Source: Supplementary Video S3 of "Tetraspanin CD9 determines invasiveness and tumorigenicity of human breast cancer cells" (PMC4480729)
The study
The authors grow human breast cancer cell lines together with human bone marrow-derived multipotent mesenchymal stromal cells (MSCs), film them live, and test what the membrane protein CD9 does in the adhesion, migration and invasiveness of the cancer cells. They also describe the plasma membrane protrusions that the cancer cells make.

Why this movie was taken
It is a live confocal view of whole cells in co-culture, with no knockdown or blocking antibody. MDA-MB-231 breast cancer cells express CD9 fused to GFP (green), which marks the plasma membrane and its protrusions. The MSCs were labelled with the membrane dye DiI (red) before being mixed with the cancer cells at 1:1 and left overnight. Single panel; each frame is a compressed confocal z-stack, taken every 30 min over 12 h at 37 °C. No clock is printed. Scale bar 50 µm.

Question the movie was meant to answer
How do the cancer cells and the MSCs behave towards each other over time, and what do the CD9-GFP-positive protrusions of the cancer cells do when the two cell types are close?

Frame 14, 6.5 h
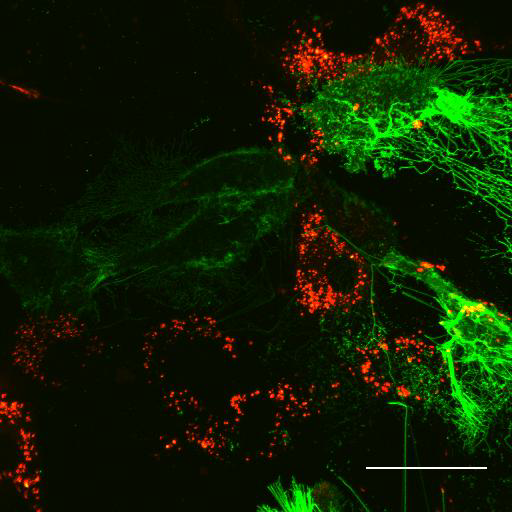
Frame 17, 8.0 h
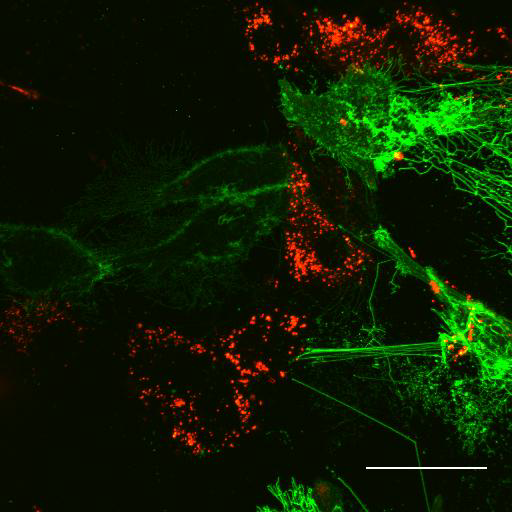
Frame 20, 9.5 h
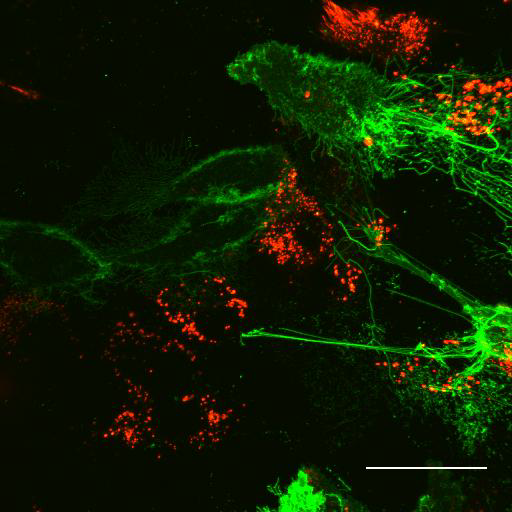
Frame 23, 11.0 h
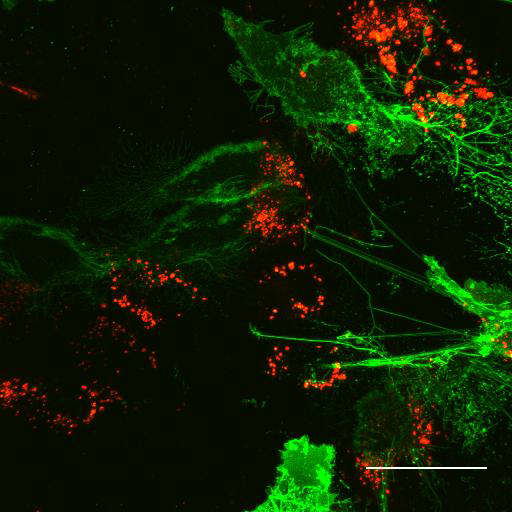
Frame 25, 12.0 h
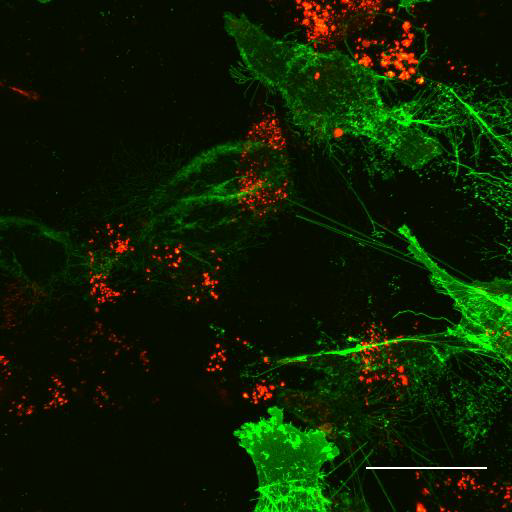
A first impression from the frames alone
Two MSCs in turn draw CD9-rich cables out of the same cancer cell, and the cell body does not follow. Seen: after an MSC crosses the cell's territory, the cell's downward cords are replaced by sideways fibres pointing after it (7.0-7.5 h). By 8.0 h these form a straight parallel bundle nearly 60 µm long that ends at the MSC's rear granules. The bundle thins to one or two strands, stops following, frays, recoils and is gone by 12.0 h. A second bundle follows other MSC granules from about 10.5 h and still holds at 12.0 h. The body shifts only about 10-15 µm, away from the first MSC. Inference: MSCs extract membrane cables by adhesion and traction, and the cables load, merge, fail and form again. This would make the stromal cell the motor for some cancer cell protrusions. Contact is not resolved and active outgrowth could contribute.

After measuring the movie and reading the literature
Moving stromal cells may drag cancer cell cables
As two of four stromal cells crawled away from one cancer cell, long membrane cables from that cell lengthened behind them while its edge hardly moved, which suggests but does not prove that stromal cells can pull such cables out.

What is missing comes first. No test here shows contact, force or which cell moves first: the stromal outline is unlabelled, frames are projections, and they are 30 minutes apart. The evidence is one cancer cell in one field; the other movies cannot test it.

Four DiI-labelled stromal cells left the lower CD9-GFP cancer cell after 6.5 h. Two left with a clear lengthening bundle, one is ambiguous, and one left without.

The best case is the paper's MSC "I". As it crawls left, green strands follow, gather into a straight bundle, and reach about 60 µm at 8.0 h and 83 µm at 9.5 h. The cancer cell's edge shifts at most 13 µm, mainly the other way, though the cell is cut by the image border. Horizontal steps of tip and stromal cell match (r=0.94, six steps, exact p=0.010), while bystander stromal cells do not (r=-0.20). But the match leans on one large jump: without it p=0.058, and without the first point as well p=0.21. Vertical steps disagree. When the stromal cell gets ahead, the tip stops and slips back; later a fragment remains where the tip was. Drift is at most 1.2 pixels.

The second bundle overlaps a large-granule clump by eye, but its tip depends on the threshold and the steps do not match. A third cable, from off-frame, stalls for one step while the stromal cell moves 12 µm, so it is weak support.

The same field shows what ordinary retraction fibres do: the upper cell's edge withdraws 165 pixels while fibre tips stay put. Bundle 1 does the reverse, so the paper's rule that length follows the cancer cell's own travel (ratio 0.82) does not describe it.

Seen: elongation behind a departing cell, thinning, stalling and a left-over fragment. Inferred: adhesion and pulling, at about 60%. Active outgrowth, perhaps triggered by pulling, stays at about 25%; beads can do this to filopodia, and fixed cancer cells make long magnupodia without stromal cells.

The source prints the 8 h frame in Fig. 8B with the cable visible but discusses only another invasion. The nearest known result is macrophages dragging airinemes in zebrafish; cells moving apart also leave nanotubes. What is left as new is a stromal-breast cancer example with a multi-strand CD9 bundle from a nearly still edge. Fast imaging with a stromal membrane marker, cable cutting, and stopping the stromal cell would decide it.

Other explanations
1. Active outgrowth toward or along the MSC, including growth triggered by pulling: about 25%. The top tip speed, about 1.2 µm/min, does not exclude it. H leaving without a bundle and the imperfect steps fit it equally well. Against: the advance stops once the MSC is ahead. PMC6689027 shows pulled filopodia can grow, so a mixture is plausible.

2. Retraction fibres from cancer cell movement (the paper's model for unbranched bundles): about 5% for bundle 1, because the tip moves and the body edge barely does; the upper cell shows the true pattern. For the MSC G strands it is a serious rival, since the arm retracts.

3. Overlap in projection without contact: about 6%. No z-sections; only internal granules mark the MSC.

4. Fluid flow (the paper says magnupodia float): about 3%; cables lie at several angles.

5. Drift or display artefact: about 1%.

Identity caveat: DiI cells could include hybrids or dye-positive cancer cells; Fig 8B labels this one MSC I.

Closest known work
- PMC7479939 (opened), nearest: macrophages grip zebrafish xanthoblast blebs and drag them, and the airineme filament lengthens as the macrophage migrates. Same: a moving partner lengthens another cell's protrusion. Different: cell types, single filament with vesicle, signalling role.
- PMC4480729 (source, opened): same bundles, credited to cancer cell migration.
- PMC13237313 (review, opened): cells in contact move apart and leave bridges that become nanotubes. Same general mechanism; no one-sided multi-strand bundle in the passages read.
- PMC6689027 (opened): pulling filopodia tips with trapped beads causes growth. A bead, not a cell, pulls.
- PMC10431708 (opened): fibroblasts leave membrane tracks for cancer cells; also says fibroblasts can pull cancer cells. Membrane donor is reversed.
- PMC10400000 (excerpts opened): nanotubes between CAFs and MDA-MB-231 carry mitochondria; excerpts do not treat pulling.
- PMC12491826 (abstract only): CD44 in airineme-macrophage adhesion.

Left as new: an MSC-breast cancer example with a multi-strand CD9 bundle and a nearly still donor edge.

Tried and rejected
- Drift: rejected. Registration in a check used dim moving cells, gave false shifts and was discarded.
- Retraction fibres for bundle 1: rejected by the static-tip contrast.
- Lead or lag: offsets of one frame give r of about -0.2 and +0.3, but 30 min sampling cannot order events.
- My earlier claim that the off-frame cable stalls and jumps "with the same MSC" was too strong: the MSC moved 12 µm during the stall. Withdrawn.
- My earlier use of bundle 2 as a matched-step repeat: withdrawn; tip is threshold-dependent.
- Parametric p=0.004 replaced by exact permutation p.
- Frames 5-8: green strands trail another DiI cell but come from off-frame; origin unseen, so not counted.
- Automatic tips at frames 13-14 and the first off-frame segmentation were unreliable.
- Other movies: unsuitable. One search was refused on quota, so the print search is incomplete.

